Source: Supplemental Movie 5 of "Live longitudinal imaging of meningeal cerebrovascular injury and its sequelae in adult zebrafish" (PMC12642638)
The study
The authors use an ultrasonic dental scaler, pressed on the closed skull of anaesthetised adult zebrafish (standard setting 1 s, 6.4 W, 3 g), to rupture blood vessels in the meninges, then image vessels and immune cells through the translucent skull of living, intubated fish.

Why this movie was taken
To follow dural blood vessels live over hours with and without injury. Fish are adult Tg(kdrl:mcherry) on a pigment-free casper background; kdrl:mcherry labels blood vessel endothelium, shown in white. Left panel, "Not Wounded": uninjured fish. Right panel, "Wounded": fish 1 day after injury. The cartoon's yellow box marks the imaged region of the head, which includes dural venous sinuses. Teal is a highlight added by the authors, not a second marker. Transcranial confocal time-lapse, 10 h according to the title and caption (the main text gives 24-40 h post-injury); the printed clock starts at 00.0 hours. Scale bars 100 µm. The movie ends on an unlabelled close-up, apparently of the wounded fish (unsure).

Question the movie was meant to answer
What, if anything, do dural blood vessels do over these hours in an injured fish compared with an uninjured one, and where?

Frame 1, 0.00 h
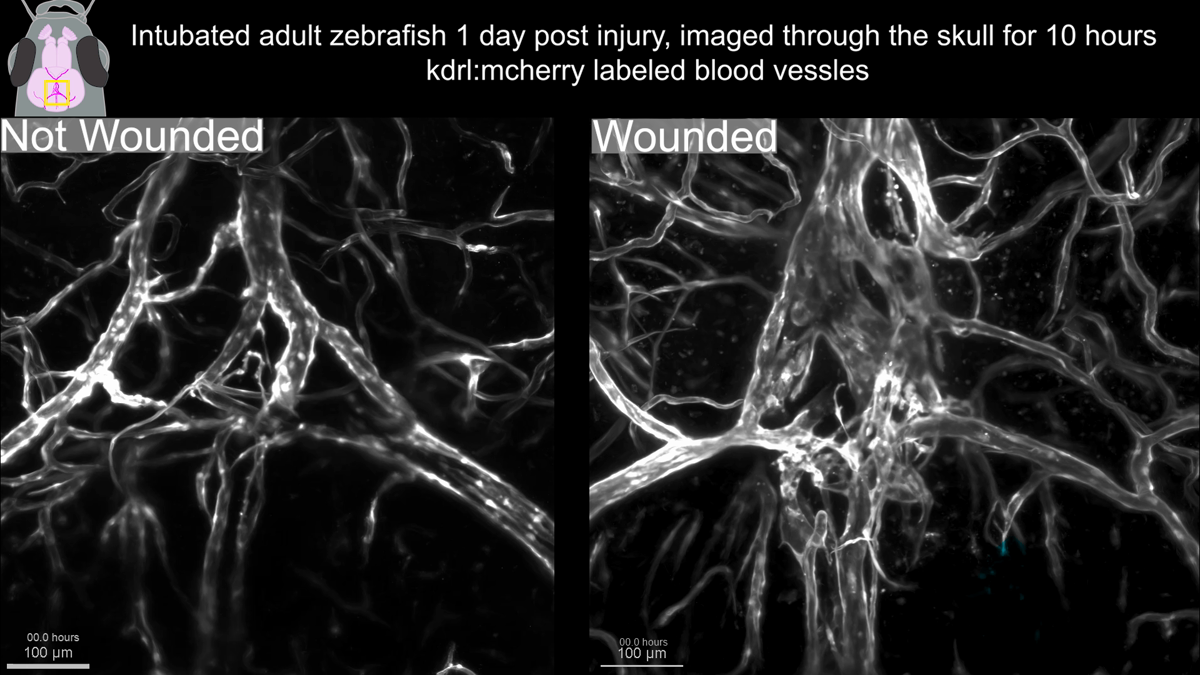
The dural vasculature drains the brain: thin-walled venous sinuses in the outer meninges collect blood from smaller veins and carry it out of the head. The kdrl:mcherry reporter marks the endothelial cells lining these vessels but not blood, so it shows where endothelium is, not whether blood flows through it. In healthy adults, endothelium is mostly quiescent. After rupture, endothelial cells can reseal the wall, migrate, sprout or prune branches, typically under VEGF and inflammatory signals. The movie asks whether they do so here, and where.

In the uninjured fish, the sinuses form discrete, smoothly bounded tubes that converge near the midline and run out laterally, with finer vessels between them. In the fish one day after injury, the midline endothelium instead forms a broad, uneven sheet pierced by gaps, leading into a tangle of irregular, brightly labelled fragments at the junction. This probably reflects ruptured, dilated or already remodelling sinus walls, though different animals also differ in anatomy. Faint specks scattered between its vessels could be endothelial debris or phagocytes that have engulfed it. Away from the midline, its branches still look like continuous tubes. The authors' highlight marks a tiny spot near fine branches below one lateral sinus, a candidate site of growth, but one frame cannot show that.

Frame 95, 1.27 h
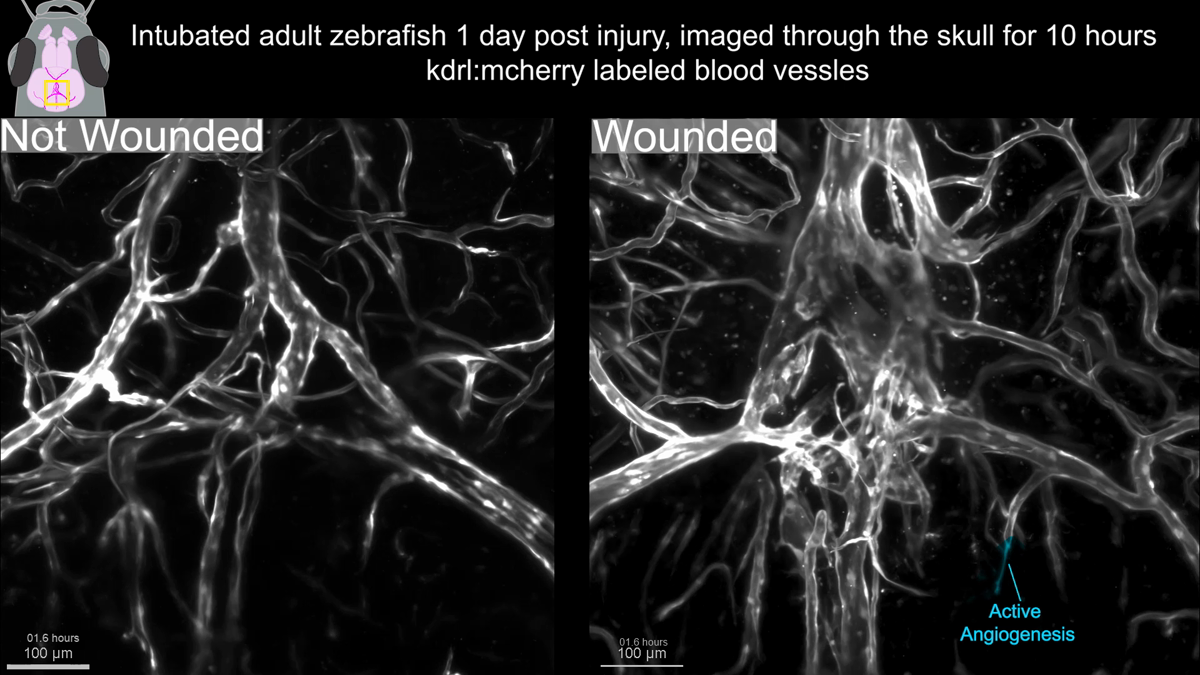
By 1.6 h on the printed clock, endothelium in the injured fish is sprouting. Below the lateral sinus, the fine branch flagged earlier as a candidate has extended a thin, tapering process away from its parent vessel, gaining roughly 50 µm. The authors call this active angiogenesis. Known sprouts are led by a migrating tip cell following VEGF, with stalk cells behind, and in mice dural vessels need endothelial VEGFR2 to regrow after head injury (PMC7395111). Torn, poorly perfused tissue and inflammatory cells are probable sources of that signal here. Label alone cannot show whether the sprout has a lumen.

The sprout lies at the edge of the authors' marked wound area, a vessel-poor patch beside the midline. A second curved process, rising from the damaged midline vessels, also seems to reach further into this patch.

At the midline, the wall running from the other lateral sinus up the side of the sheet loses more than half its label within about a quarter of an hour, near 1.5 h, leaving a faint outline in the same place while its neighbours stay bright. So local and abrupt a loss fits death or rupture of wall cells better than a focus shift, though no death marker is present.

The uninjured network shows no clear new branches, only brightness and focus changes.

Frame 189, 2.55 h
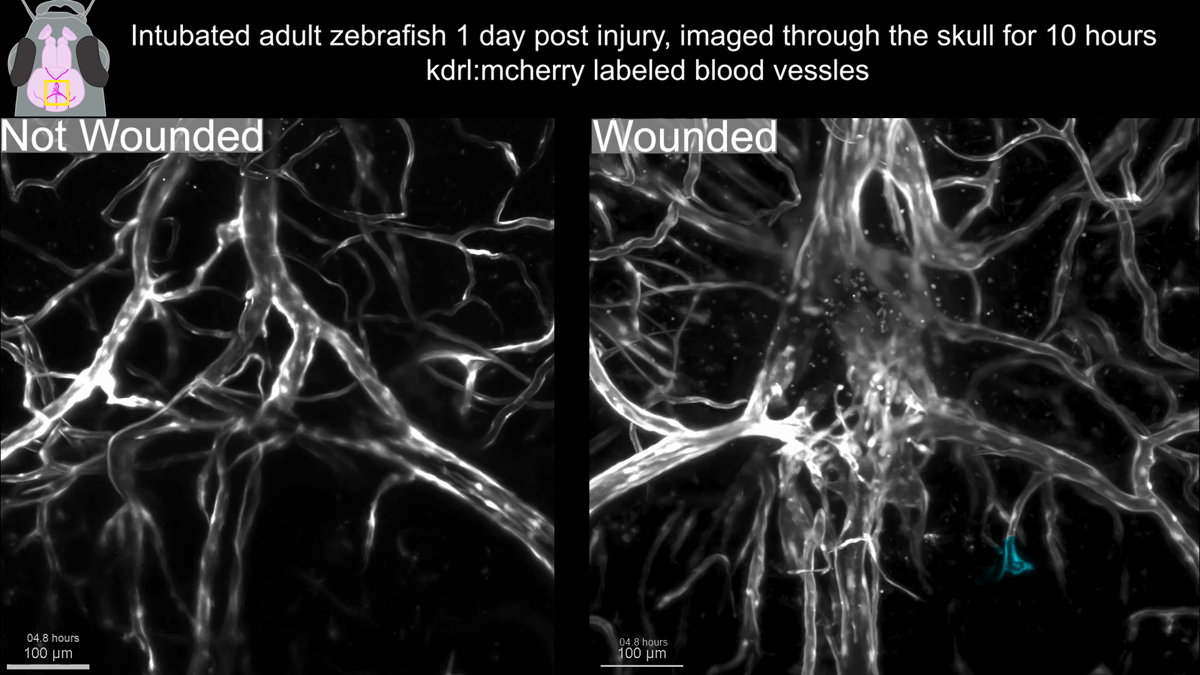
The injured midline endothelium is losing its walls while the nearby sprout reshapes itself. The peaked arch of vessel wall fades at its apex within about half an hour, between 2.4 and 2.8 h on the printed clock, leaving a dim, beaded trace in place before its arms also shrink. The remaining endothelium there contracts into short stubs and rounded bodies, some processes ending in bright knobs. Loss in place, beside vessels that stay bright, suggests cell death or rupture more than simple retraction, but without a death marker this is a guess.

Small specks gather over the fading sheet and change position within minutes, while the surrounding walls stay put. They are probably motile phagocytes, perhaps carrying endothelial material as macrophages do in other zebrafish wounds (PMC6028026), but drifting debris is not excluded.

The sprout keeps its slender leading process until almost 3 h, then withdraws it completely by about 3.5 h. A broad foot takes its place and by 4.8 h is forked, consistent with a tip cell dropping one protrusion and exploring in several directions. Its leading end has not visibly joined another vessel.

The uninjured network keeps its architecture, so such remodelling is not an inevitable result of imaging.

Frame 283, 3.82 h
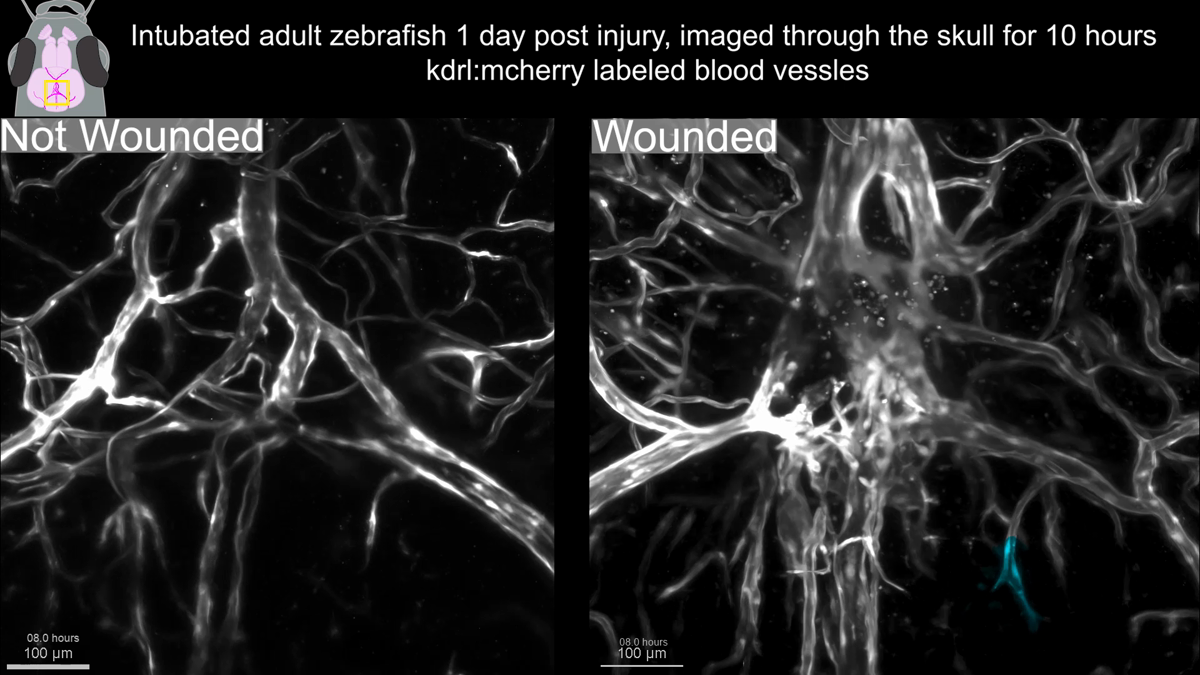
The injured fish's sprout tries two routes before one wins. From 4.8 to about 7 h on the printed clock, the prong nearer the midline lengthens by at least 45 µm and leads; it then shrinks to a short arm within about an hour, while its rival grows steadily and by 8.0 h reaches roughly 55 µm further from the lateral sinus. This fits a tip cell, or two competing ones, stabilising one protrusion along a guidance cue, probably VEGF, with stalk cells behind; cell boundaries are not resolved, and the winning tip has visibly joined nothing.

At the midline, loss continues: the wall from the opposite lateral sinus up the side of the sheet, already dim, fades further above a bright stump. Around that stump, however, the endothelium forms thicker, slender or looped processes toward the tangle, so loss and probable regrowth coexist. Specks persist and keep changing position, consistent with moving phagocytes or drifting debris.

The uninjured network keeps its layout, with one small exception: a hair-thin strand between two sinus branches has almost gone by 8.0 h, leaving a rounded knob on one branch. Fine pruning can therefore occur without injury.

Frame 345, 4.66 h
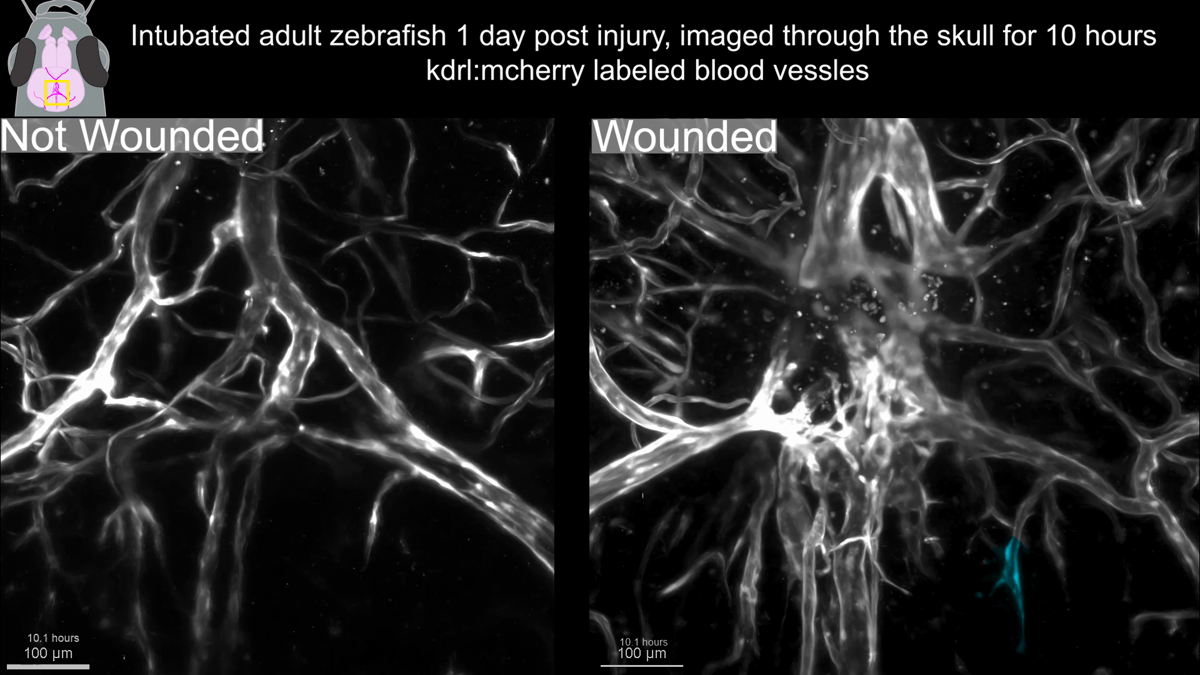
The injured fish's sprout keeps elongating, so its commitment to one direction holds. Between 8.0 and 10.1 h on the printed clock the leading process gains roughly 30 µm, thins to a fine tip and swings to point more directly away from the lateral sinus. The side arm persists rather than retracting, so the tip cell, or tip cells, may still be sampling two routes; no join with another vessel is visible.

At the midline, the endothelium around the bright stump now looks more like a mesh: its prongs enclose a rounded gap, and slender processes link across the tangle. This suggests neighbouring processes are meeting, though overlap in depth could mimic fusion. Nearer the upper sinus, the sheet continues to thin to a gap below a sharper edge. Specks there gather into tight clusters, probably phagocytes packed with engulfed endothelial material.

The uninjured network still shows no sprouting, which links this growth to injury, within the limits of one fish each.

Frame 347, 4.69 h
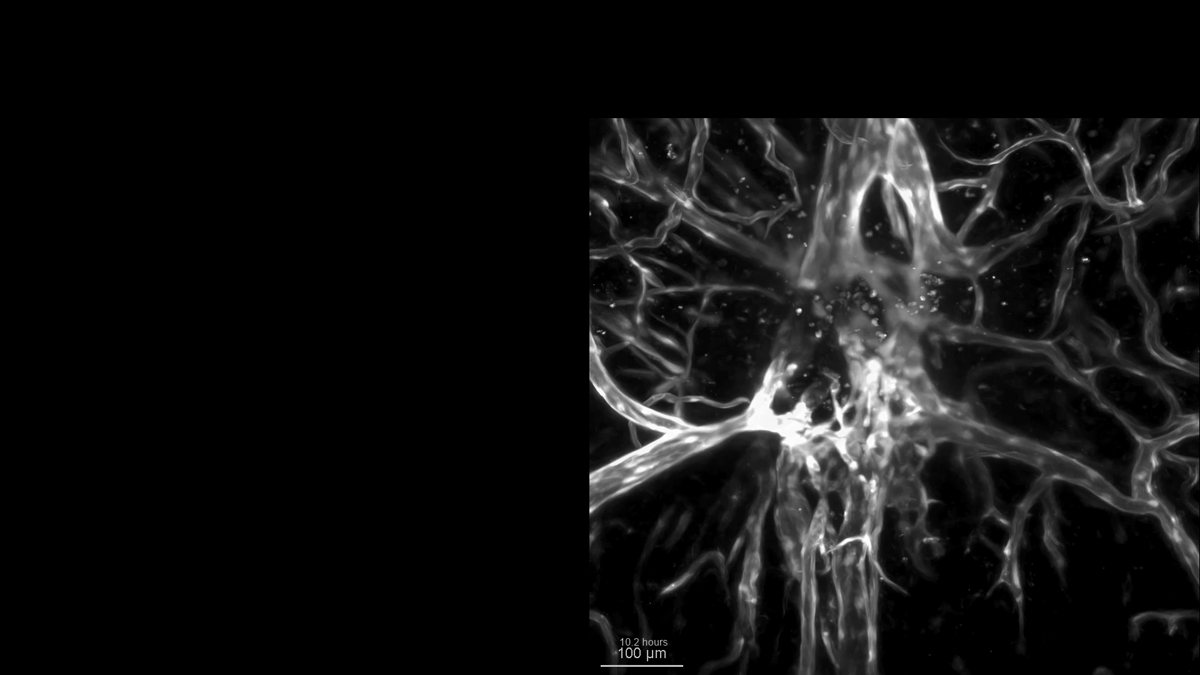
Neither growth nor loss is visible in the injured vasculature across this step, only about 0.1 h on the printed clock (10.1 to 10.2 h). The stump, the mesh around its rounded gap, the thinning midline sheet and the speck clusters all persist, so these are structures stable over minutes, remodelled over hours.

With the authors' highlight gone, the sprout's own kdrl:mcherry signal shows endothelium continuous with its parent branch and ending in two prongs, which supports real vessel growth. Its farthest tip is fainter than the highlight implied, as expected of a very thin process, but it ends at the same place. The roughly 30 µm gained over the last two hours therefore stands, and nothing has retracted.

The uninjured fish is no longer displayed, so it offers no further comparison.

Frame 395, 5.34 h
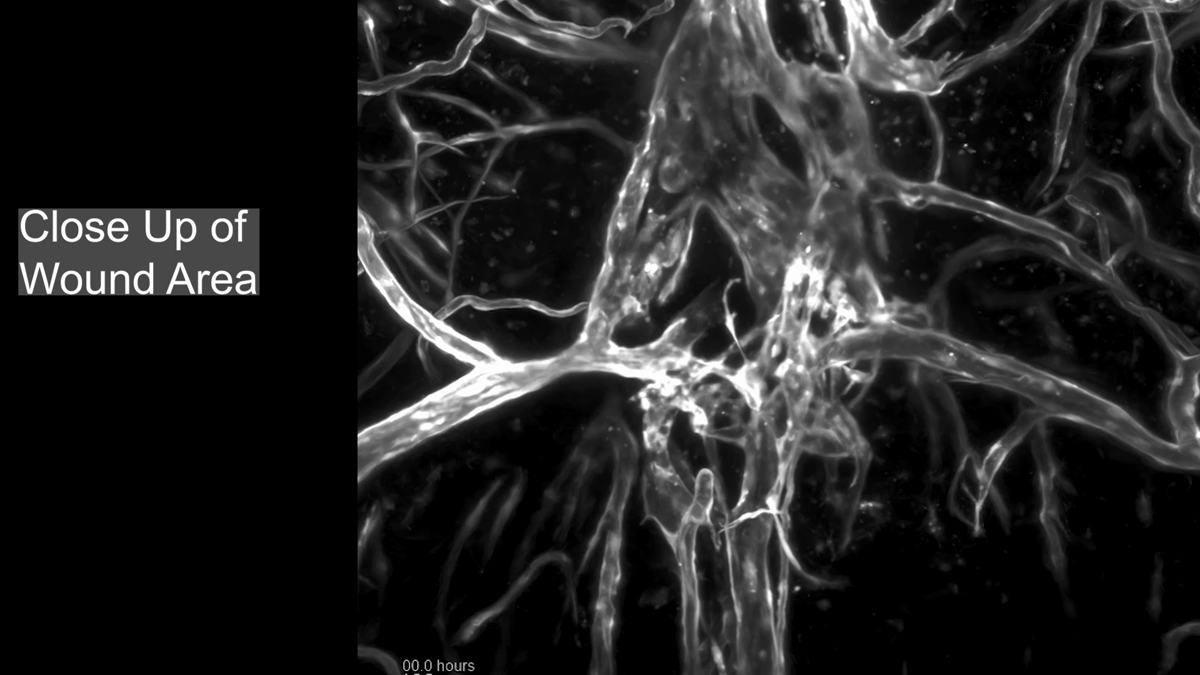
The injured fish has not rebuilt its midline vessels: the printed clock returns to 00.0 hours, so the apparent regrowth of wall is a restart of the same recording, enlarged. Matching sinuses confirm the same animal.

Set against 10.2 h, this view gives a direct before and after. At the start, a slender, bright-edged wall still joins the lateral sinus to the midline sheet, and the peaked arch is whole. By the end both are lost and a compact bright stump sits at the junction. Some endothelium may have gathered there, but wall and arch faded in place rather than shortening, so part of it probably died or broke up. Few specks overlie the sheet now, supporting their later accumulation as the wall broke down.

Damage is already present, though: ragged, lumpy endothelium lies inside the arch, fine processes with knobbed ends rise from the tangle, and rounded outlines dot the sheet, possibly rounded cells. The authors' "wound area" close-up includes this midline, which supports injury as a reason for its shape.

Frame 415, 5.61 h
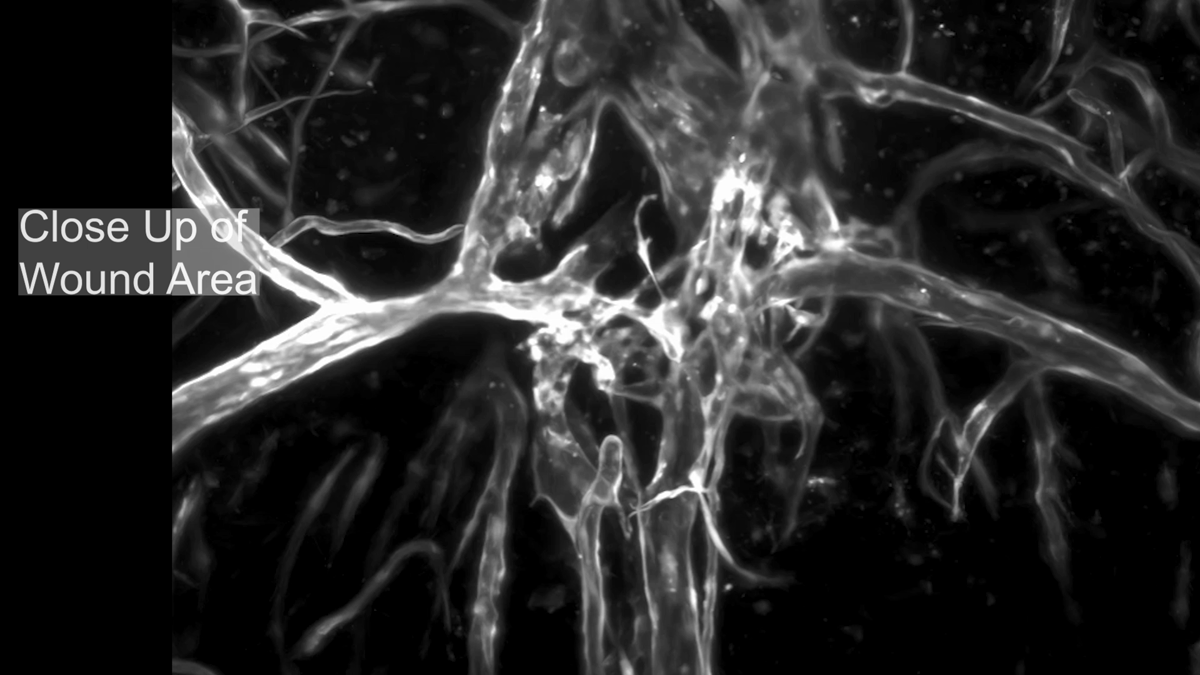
The injured vasculature does not change here: every vessel keeps its shape and connections while the view enlarges around what appears to be the same 00.0-hour starting state. It therefore adds no evidence of growth or loss.

The enlargement does clarify what remodelling starts from. The lateral sinuses and a slender vessel joining one of them to the midline have paired bright edges around a dimmer core, as expected of endothelium lining a lumen. Below the tangle, a finger-like vessel with similar paired walls ends in a rounded tip, perhaps a severed vessel that has resealed, or one bending out of the imaged depth. Thinner processes nearby show no resolvable core and may be cellular extensions or collapsed vessels. The fine branch below the opposite lateral sinus, probably the later sprout's parent, already ends in a narrow point, so sprouting may have begun before recording.

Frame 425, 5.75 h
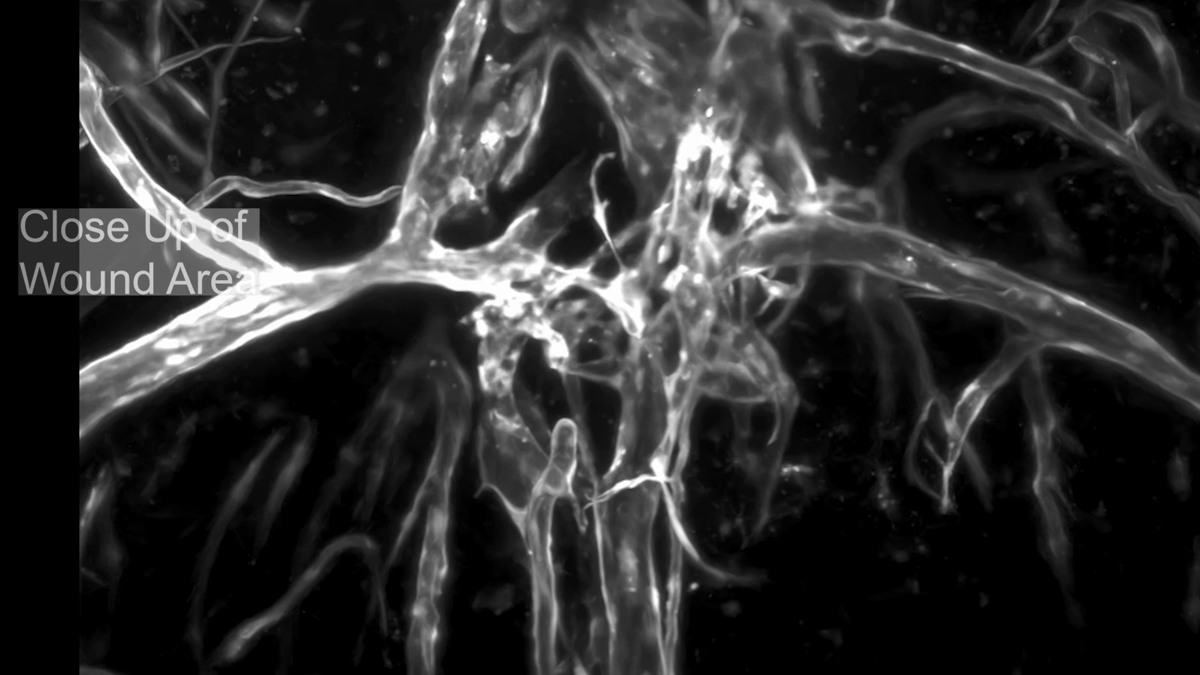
The injured vasculature shows no growth or loss here: the sinuses, the peaked midline arch, the tangle and the blunt, finger-like vessel all keep their form and connections as the view enlarges further. No clock is in view, but every structure still matches the 00.0-hour state, so probably no time has passed. The knobbed, hooked process rising from the tangle is likewise unchanged.

The enlargement does show what the later sprout starts from. The pointed branch below the lateral sinus is not isolated. A faint curved strand runs down beside it and meets its tip, almost forming a small loop, and a short, bright bridge ties the branch to the fine vessel from which that strand arises. A short spike also projects from the branch into the loop. Such contacts could be remnants of a small network torn by the injury, or links already made by early sprouting; one time point cannot separate these.

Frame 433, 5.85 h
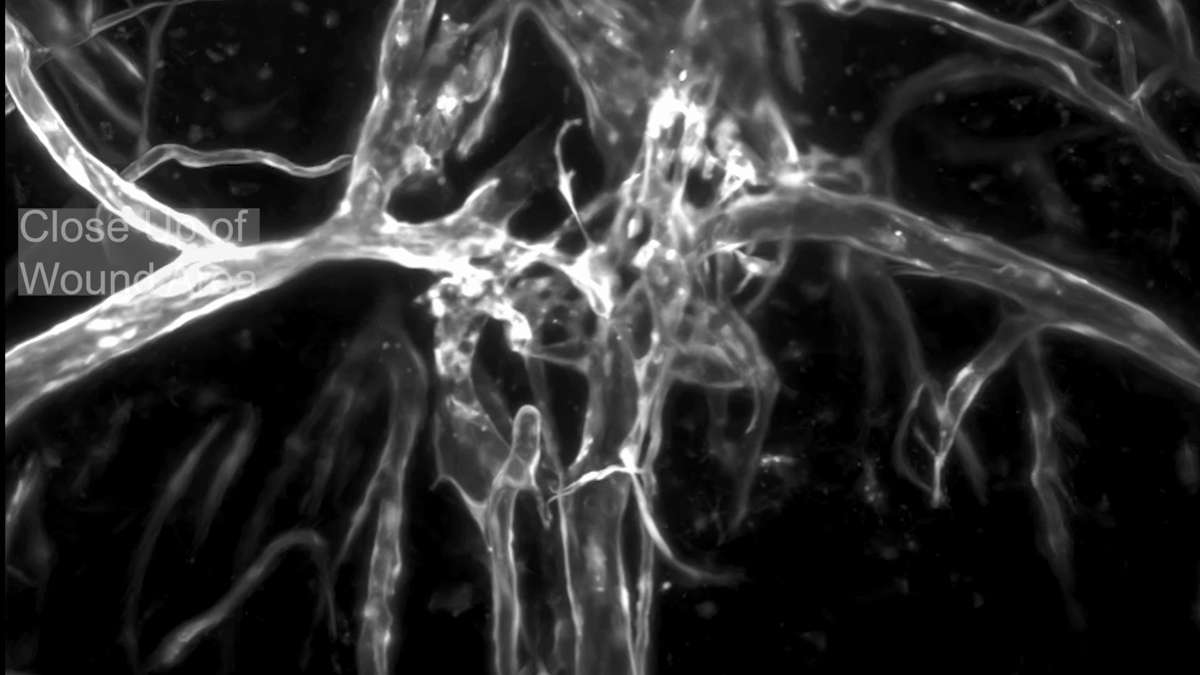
The injured vasculature does not visibly grow or regress here. The arch, tangle, blunt finger-like vessel and lateral sinuses keep their shapes and connections while the view shifts and enlarges slightly. Once that enlargement is allowed for, the knobbed process is no taller and its hook is unchanged, and the small loop beside the pointed branch persists without extending.

The intact lateral sinus shows elongated bright patches lying along its length, more crowded where two vessels merge. They are probably thicker parts of endothelial cells or overlapping cell borders, since endothelium elsewhere is known to align with flow. Their fixed positions would fit cells of the wall rather than passing blood cells, but this appears to be a single held time point, so stillness here cannot show that the vessels are quiescent.

